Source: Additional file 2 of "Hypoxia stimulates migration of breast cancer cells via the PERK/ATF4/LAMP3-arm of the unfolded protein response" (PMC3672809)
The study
The authors use MDA-MB-231 human breast cancer cells to ask whether the unfolded protein response, including the lysosomal membrane protein LAMP3, has a role in cell migration and invasion under low oxygen. They use transwell, gap closure and spheroid assays.

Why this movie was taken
It belongs to the three-dimensional collagen assay. Spheroids were formed from about 1,000 cells each and, 24 h after formation, embedded in rat-tail collagen type I with standard culture medium. Top panel, "Negative control": cells carrying a non-targeting control vector. Bottom panel, "LAMP3 KD": cells with stable shRNA knockdown of LAMP3. Images are greyscale live imaging; no fluorescent marker is described for this movie. The dark rounded body in each panel is the spheroid; the surrounding textured area is the collagen. Images were taken every 15 min for 72 h, original magnification 200x; no scale bar or clock is shown. The file has more frames than this interval implies, so time per file frame is uncertain.

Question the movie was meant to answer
How do spheroids and their edges change over time in collagen, and does this differ between control and LAMP3-knockdown cells?

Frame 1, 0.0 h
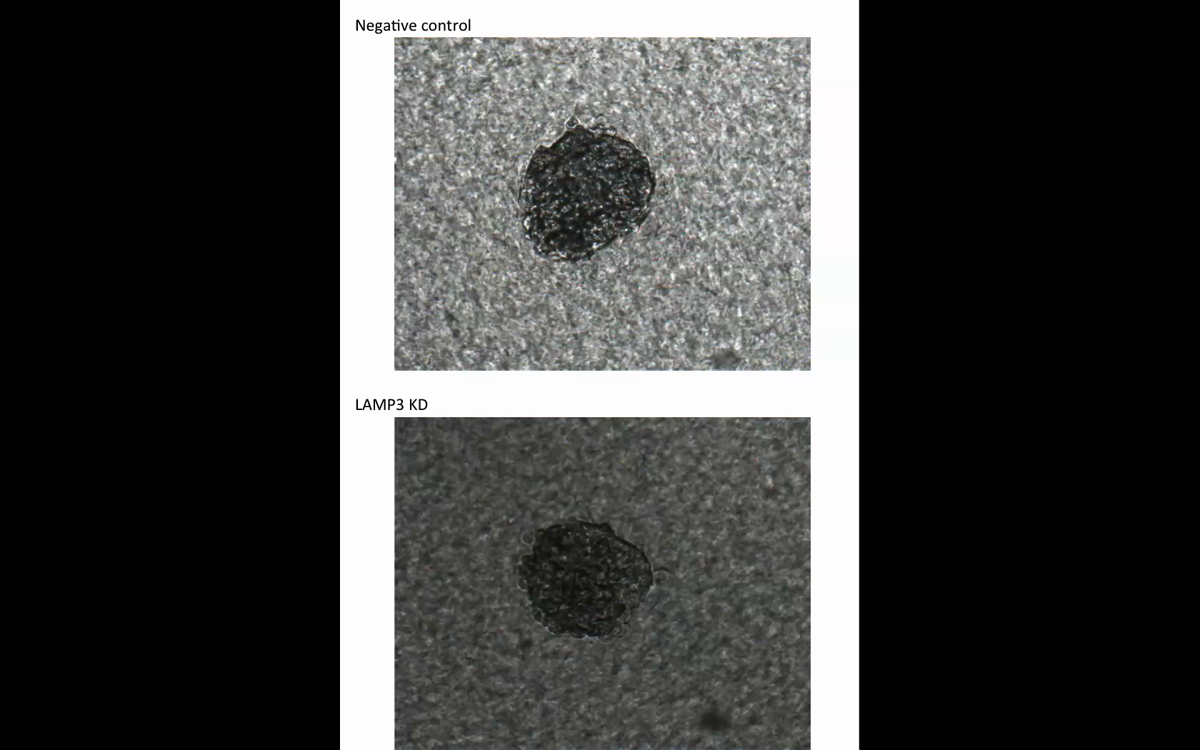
Each spheroid is a ball of roughly 1,000 MDA-MB-231 cells, a mesenchymal breast cancer line that lacks E-cadherin and so holds together only loosely, now enclosed in fibrillar collagen I. In such gels, cells at the rim typically grip fibres through integrins, extend actin-driven protrusions, pull with actomyosin, and either squeeze through pores or cut a path with membrane-bound proteases such as MT1-MMP. LAMP3 sits in lysosomal membranes and, in other work, is induced by hypoxia through the PERK/ATF4 arm of the unfolded protein response. The medium here is standard, so any low-oxygen stress would probably have to arise inside the cell mass, which this unlabelled movie cannot report. The test is whether cells short of LAMP3 leave the spheroid less readily.

At the start, neither population has invaded: both spheroids are compact, dense enough to block light, similar in size, and bounded by a fairly sharp edge with no strands of cells in the collagen. A few cells sit loosely on the control's rim, and rounded cells stud the knockdown's margin, probably incompletely incorporated or not yet spread on the matrix. The knockdown field is dimmer overall, so its darkness should not be read as denser tissue.

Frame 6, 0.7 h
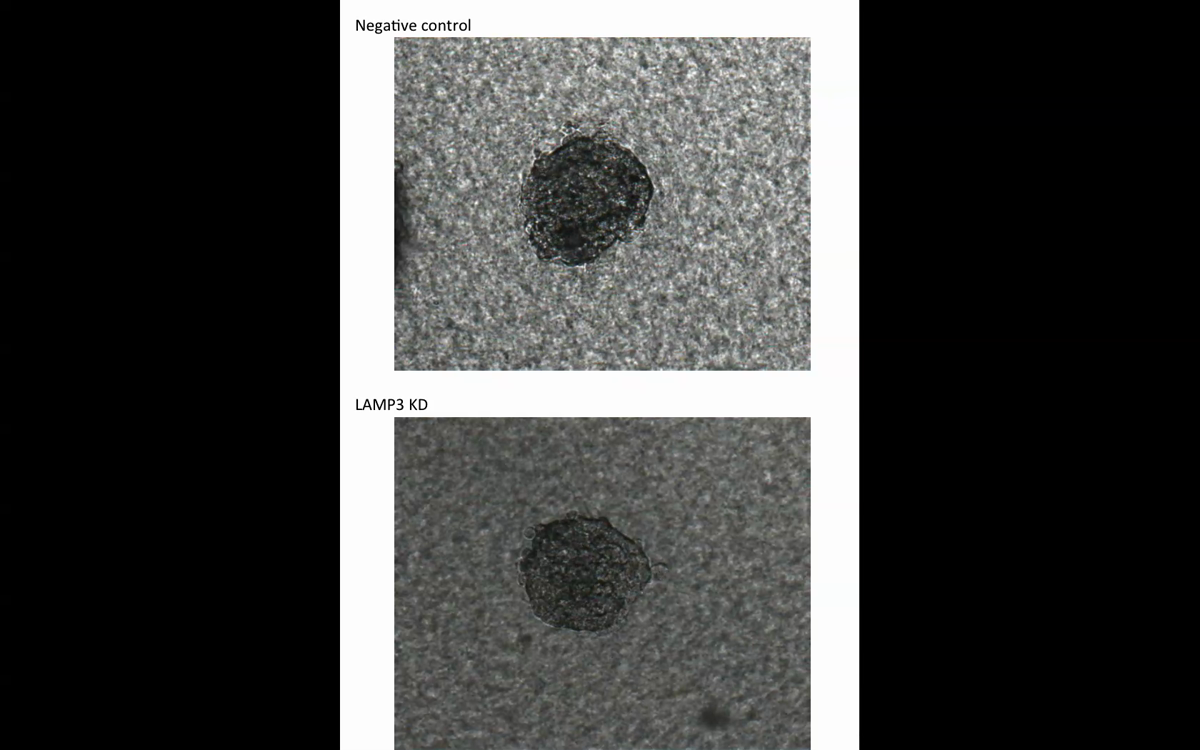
Both spheroids are still in the lag before invasion, and what has changed is confined to the surface. In the control, the peaked shoulder that carried a few loose cells has flattened into a rounder contour, leaving small rounded cells just outside it, while the opposite margin has become more scalloped. In the knockdown, the rounded cells along the lower margin stand out less and the edge there looks smoother, though those on the opposite flank persist.

Rim cells are probably shifting against weakly adhesive neighbours, with cortical actomyosin tension rounding the mass, as in other freshly embedded spheroids. A small change in focus or settling of the gel could explain part of this, since each spheroid also drifts as a whole.

Neither population sends elongated cells or strands into the collagen, so there is no LAMP3-dependent difference to read yet. Adhesion, protrusion and any matrix cutting have not yet produced visible invasion.

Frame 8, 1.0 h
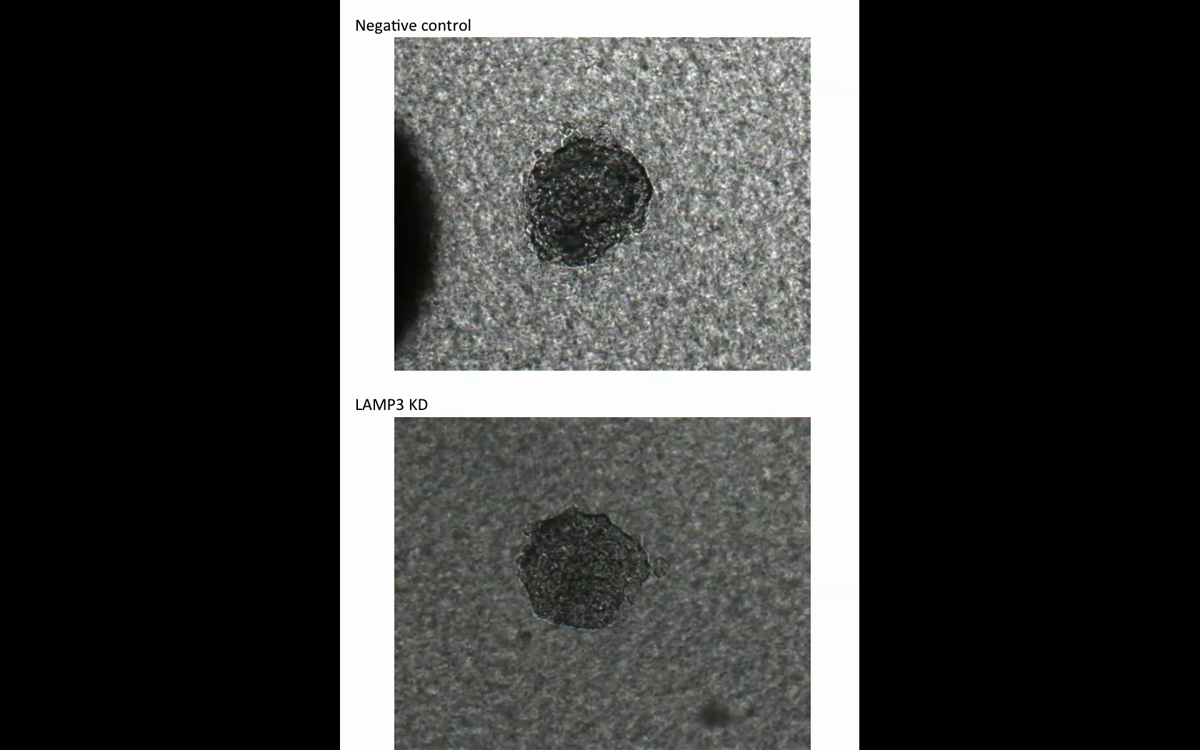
The two spheroids are still in the pre-invasive lag, but the knockdown's rim has rearranged more than the control's. Its outline turns from rounded to angular, with small peaks on the upper margin, and the rounded cells on one flank stand out less. On the opposite flank, the rounded cell that has sat against the edge since the first frames, and had faded to a thin curved outline at 0.7 h, is distinct again by 0.9 h. It has not been newly pushed out.

Rim cells are probably pulling unevenly on one another and on their first collagen contacts. The loose cell's fading and return, with no change of place, fits a focus shift better than blebbing, and the same shift could sharpen the angular outline. None of this is invasion.

The control keeps its size, scalloped margin and loose rounded cells. The blurred dark body spreading abruptly into its field is probably a bubble or gel edge, not cells. Neither population has sent elongated cells into the matrix, so the knockdown's livelier edge says nothing yet about invasive capacity.

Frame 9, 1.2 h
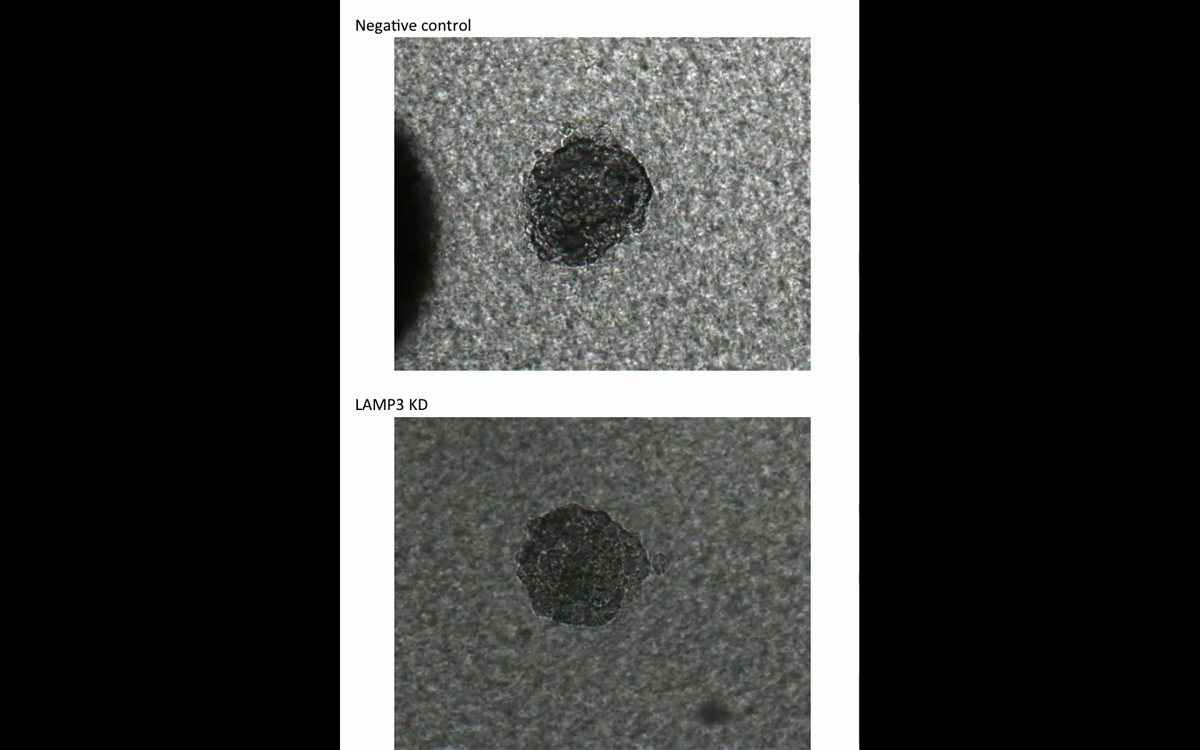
The knockdown spheroid is still in its lag, making only small adjustments at its surface. The sharp peak on its upper margin has softened into a rounder contour of shallow lobes, so the angular outline noted at 1.0 h was short-lived rather than the first step of a protrusion. Rim cells probably pull and relax against weakly adhesive neighbours without yet holding a firm grip on collagen. However, the whole outline has become crisper and the body has shifted slightly, so a focus change could account for much of this.

The rounded cell or small cluster beside the knockdown persists against the margin. It has neither elongated nor moved away, which fits loose attachment better than active migration, and its persistence argues against a brief bleb.

The control panel repeats its previous image here, so its unchanged rim and rounded loose cells say nothing about whether those cells were still. Neither population has visibly entered the matrix, so the effect of LAMP3 loss on invasion remains untested.

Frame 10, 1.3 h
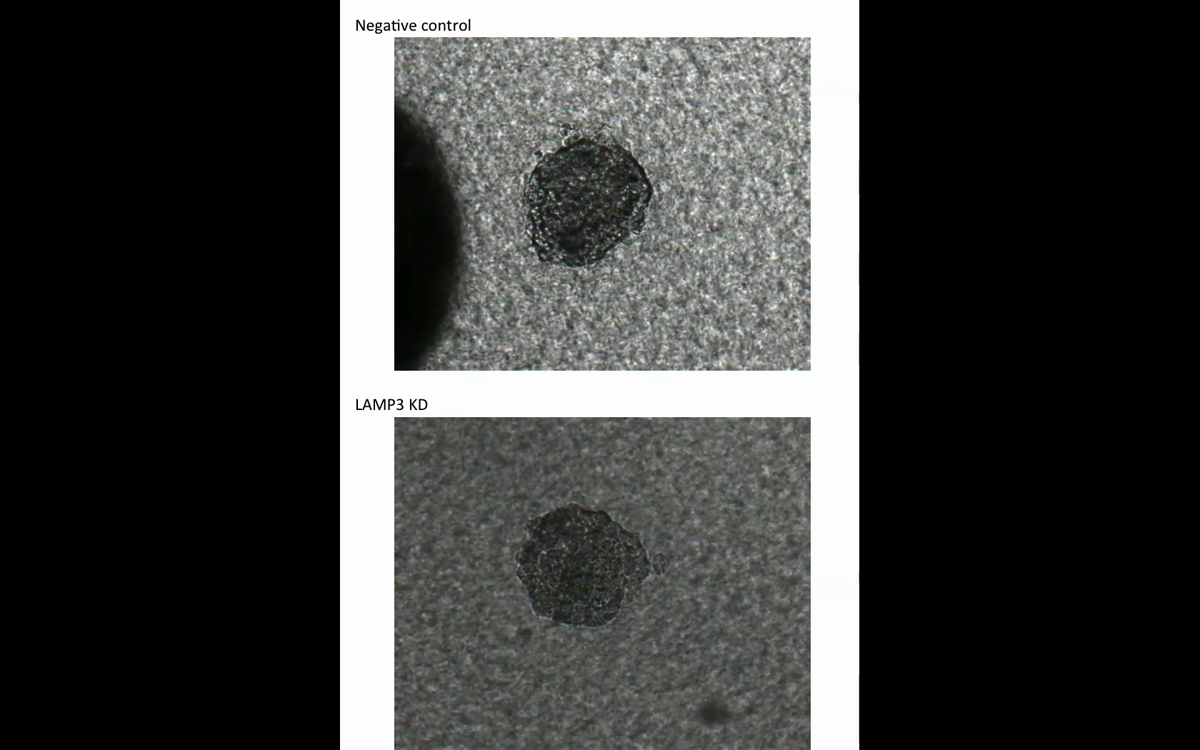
Both spheroids remain in the pre-invasive lag, with rim cells still held in the mass. In the control, the flank facing the dark body is slightly rearranged: its lower margin looks a little more lobed and the bright cell borders there have shifted, while overall size and the rest of the contour hold. Surface cells are probably jostling against weakly adhesive neighbours, but a slight change in focus or lighting could produce the same effect. The small rounded cells above the control stay beside the rim without elongating, so they show no sign of having gained traction on collagen.

The dark body has advanced further towards the control as a smooth, textureless front, which supports a bubble or gel edge over migrating cells. It does not visibly push or deform the spheroid, though it could later disturb the gel or the light there.

The knockdown panel repeats its previous image, so it gives no new information on its rim or its attached cell. Neither population has yet visibly invaded, so LAMP3 dependence cannot be judged.

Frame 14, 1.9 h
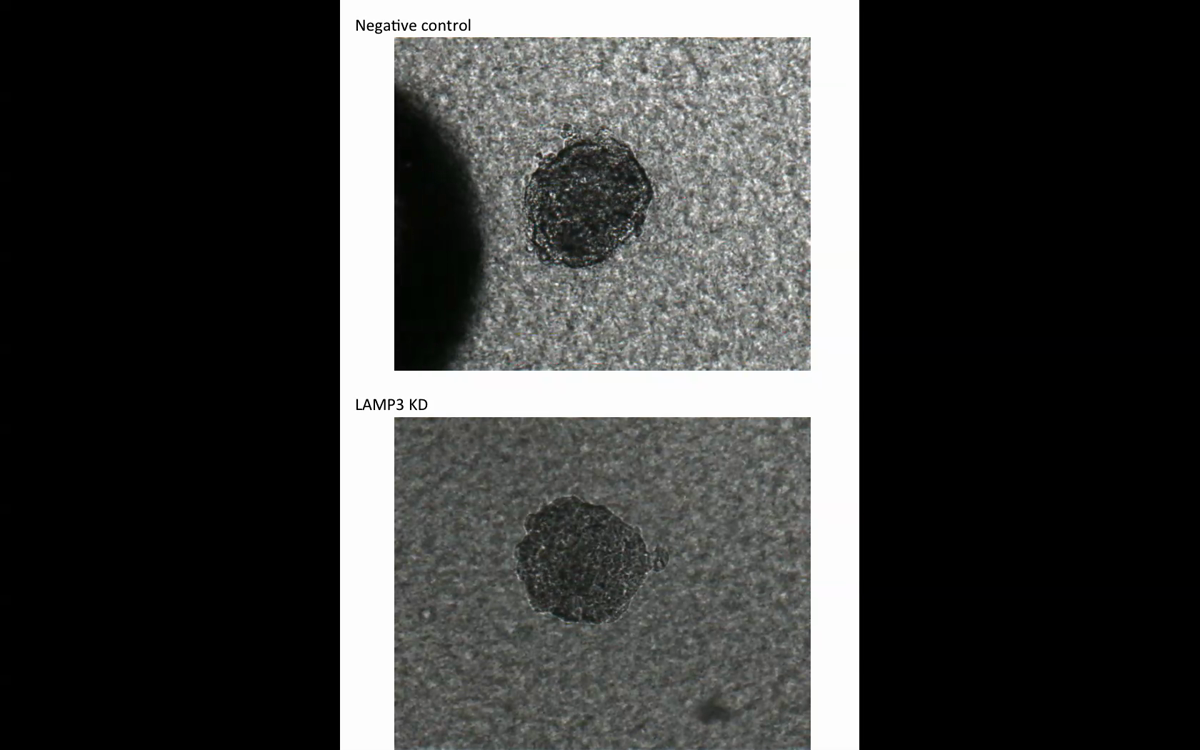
Both spheroids are still in the pre-invasive lag, with rim cells rearranging but staying attached. In the control, the recess on the lower flank away from the dark body fills out, leaving a rounder contour and a paler, looser-looking layer around the dense core. Surface cells are probably spreading or shifting over their neighbours, as cortical tension smooths the mass. However, much of the change appears late and alongside sharper detail, so a focus shift could contribute. The small cells above the control remain rounded and close to the rim, without the elongation expected of cells pulling on collagen.

The knockdown keeps its size and lobed outline. Its attached cells now look more like a small cluster than a single cell, still joined to the flank, so this is not an escape into the matrix.

The dark body advances further without visibly deforming the control. With neither population invading, LAMP3's effect remains unreadable.

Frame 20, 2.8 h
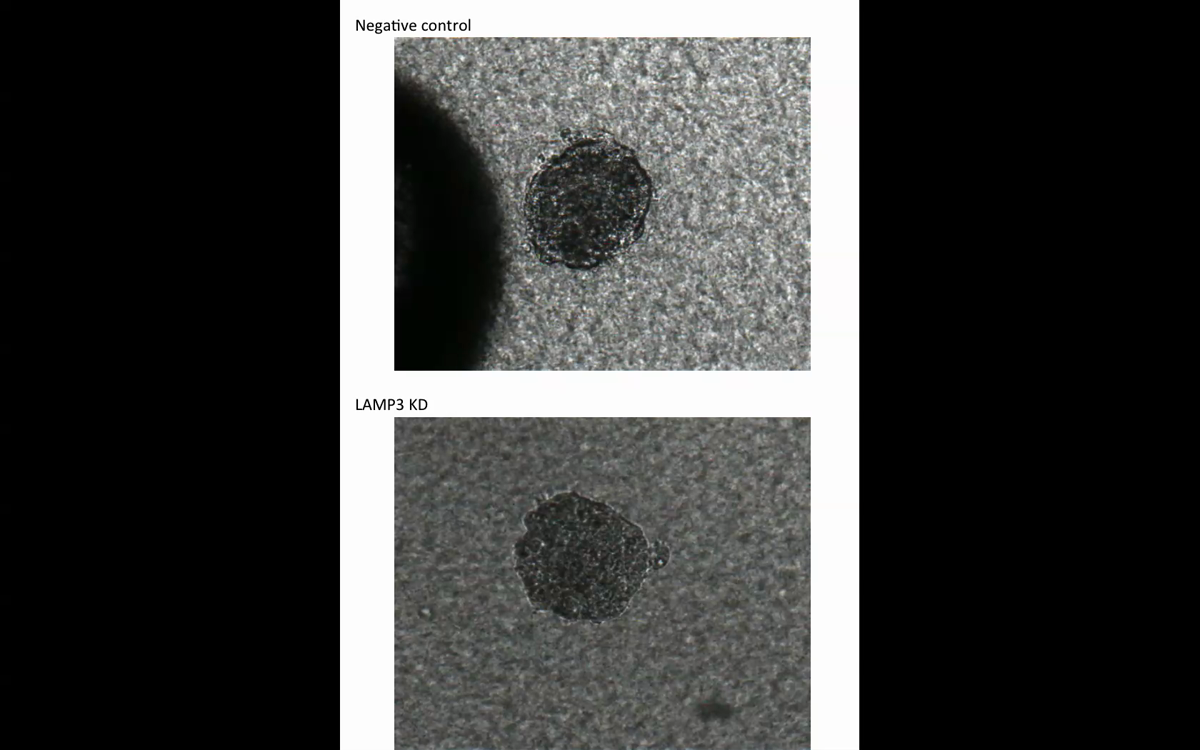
The knockdown's rim cells may be starting to probe the collagen: a few short, fine points now stand out from the upper margin, with another low on the flank opposite the attached cluster. They could be actin-driven protrusions making first integrin contacts, but they are barely resolved, and small blebs or a focus change, which the slight drift and altered edge contrast make plausible, would look similar. The attached cluster appears rounder and more distinct, yet it remains joined to the spheroid, so it still behaves like poorly integrated cells rather than invaders.

The control keeps its size and becomes slightly rounder as the lower flank away from the dark body fills out, continuing the earlier surface smoothing. Its loose cells stay rounded beside the rim. The dark body creeps closer without visibly deforming the spheroid.

Neither population has sent elongated cells or strands into the matrix, and these tentative points do not show that LAMP3 loss favours or hinders invasion.

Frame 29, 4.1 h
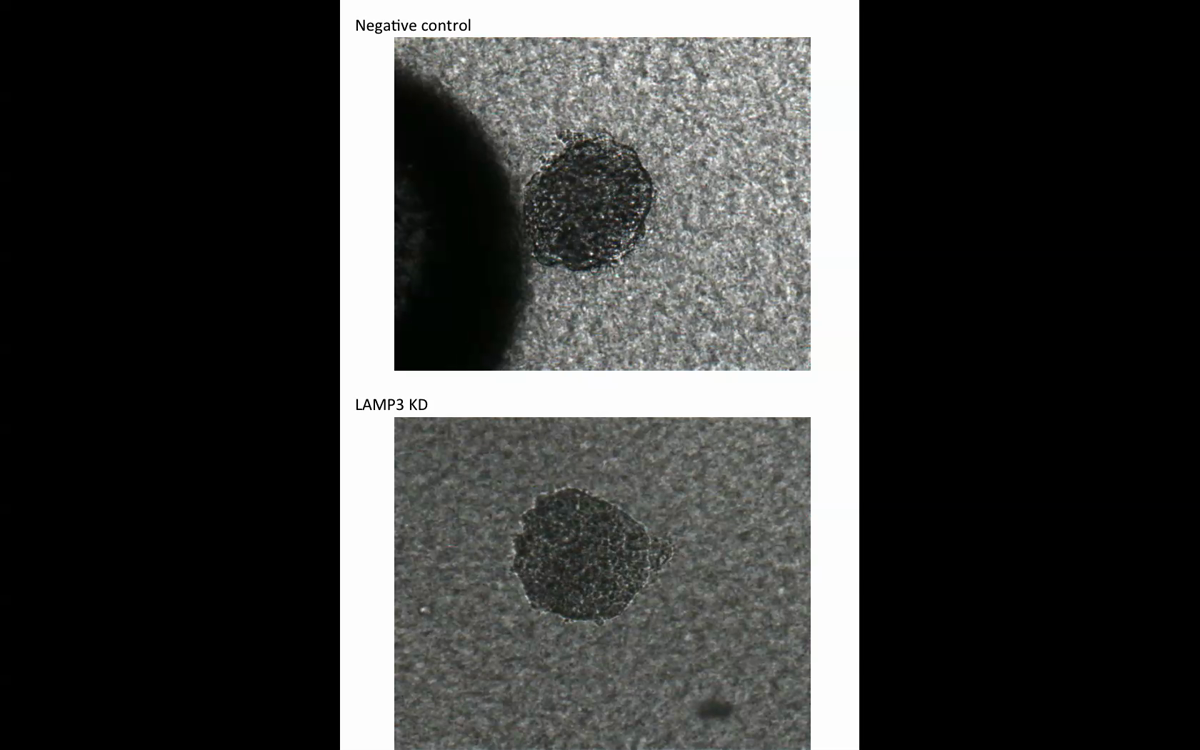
The knockdown's attached cluster is starting to behave less like passive, rounded cells. It held a smooth round outline until about 3.6 h, then became irregular, and it now tapers outward into the collagen while still joined to the flank. Its cells are probably spreading and extending actin-based protrusions as integrins engage fibres, which weakens the earlier reading of the cluster as merely poorly integrated cells. Fine points now roughen much more of the knockdown rim, supporting the tentative probing seen at 2.8 h. Cell borders inside the mass have also sharpened, so a focus shift may exaggerate this, and blebbing is not excluded.

The control keeps its size and shape, with its loose cells still beside the rim. The dark body has reached the control's nearest flank, at least in projection, without visibly denting it, but it now obscures the matrix there.

No cell has clearly detached and entered the gel. This first local outgrowth is in the knockdown, so losing LAMP3 does not visibly block early protrusion, but one pre-existing cluster cannot measure invasive capacity.

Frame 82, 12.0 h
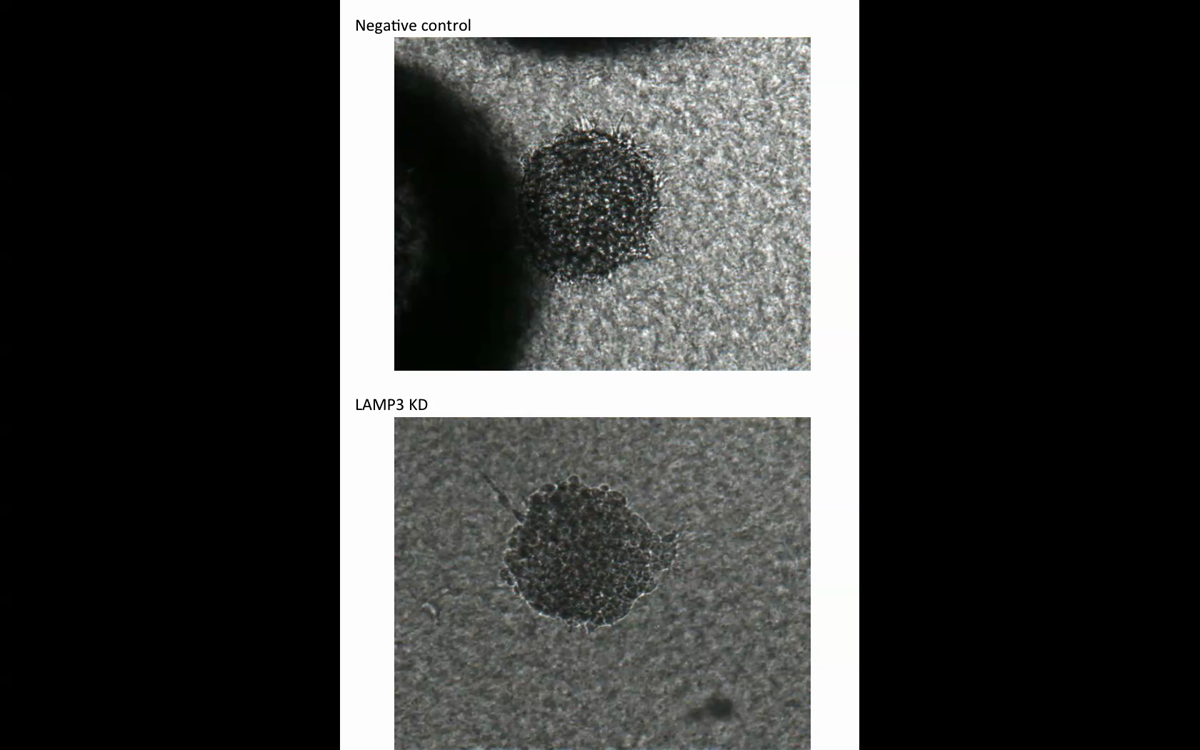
Both populations have left the lag and begun engaging the collagen, but in different patterns. In the control, fine radial spikes appear on the flank away from the dark body by about 5.5–6.8 h, then spread around most of the visible rim. A long process seen at 9.0–10.8 h is no longer visible at 12 h, so it probably retracted or left focus. Many rim cells are probably extending actin-based protrusions and testing integrin grip on fibres. The loose cells above the rim are no longer distinct, perhaps having merged into it. The dark body now overlaps the near flank, and a second one edges in above the spheroid from about 8 h, so part of the rim cannot be followed.

In the knockdown, one cell at the upper flank sends out a thin process from about 5.5 h, and its body clears the rim by about 8.7 h. A second cell stretches out behind it from about 10 h, and by 12 h the two lie end to end as a chain pointing away from the mass. The side cluster extends several points until about 8 h and loses most of them, though one corner sends out another by 11.4 h, so its outgrowth is unsteady. Elsewhere rim cells bulge as rounded lobes, suggesting loosened cohesion with little traction.

LAMP3 loss therefore does not abolish elongation or the first outward steps of a cell body, though protrusion is more widespread in the control. Focus and contrast differ between panels, and this is one spheroid each.

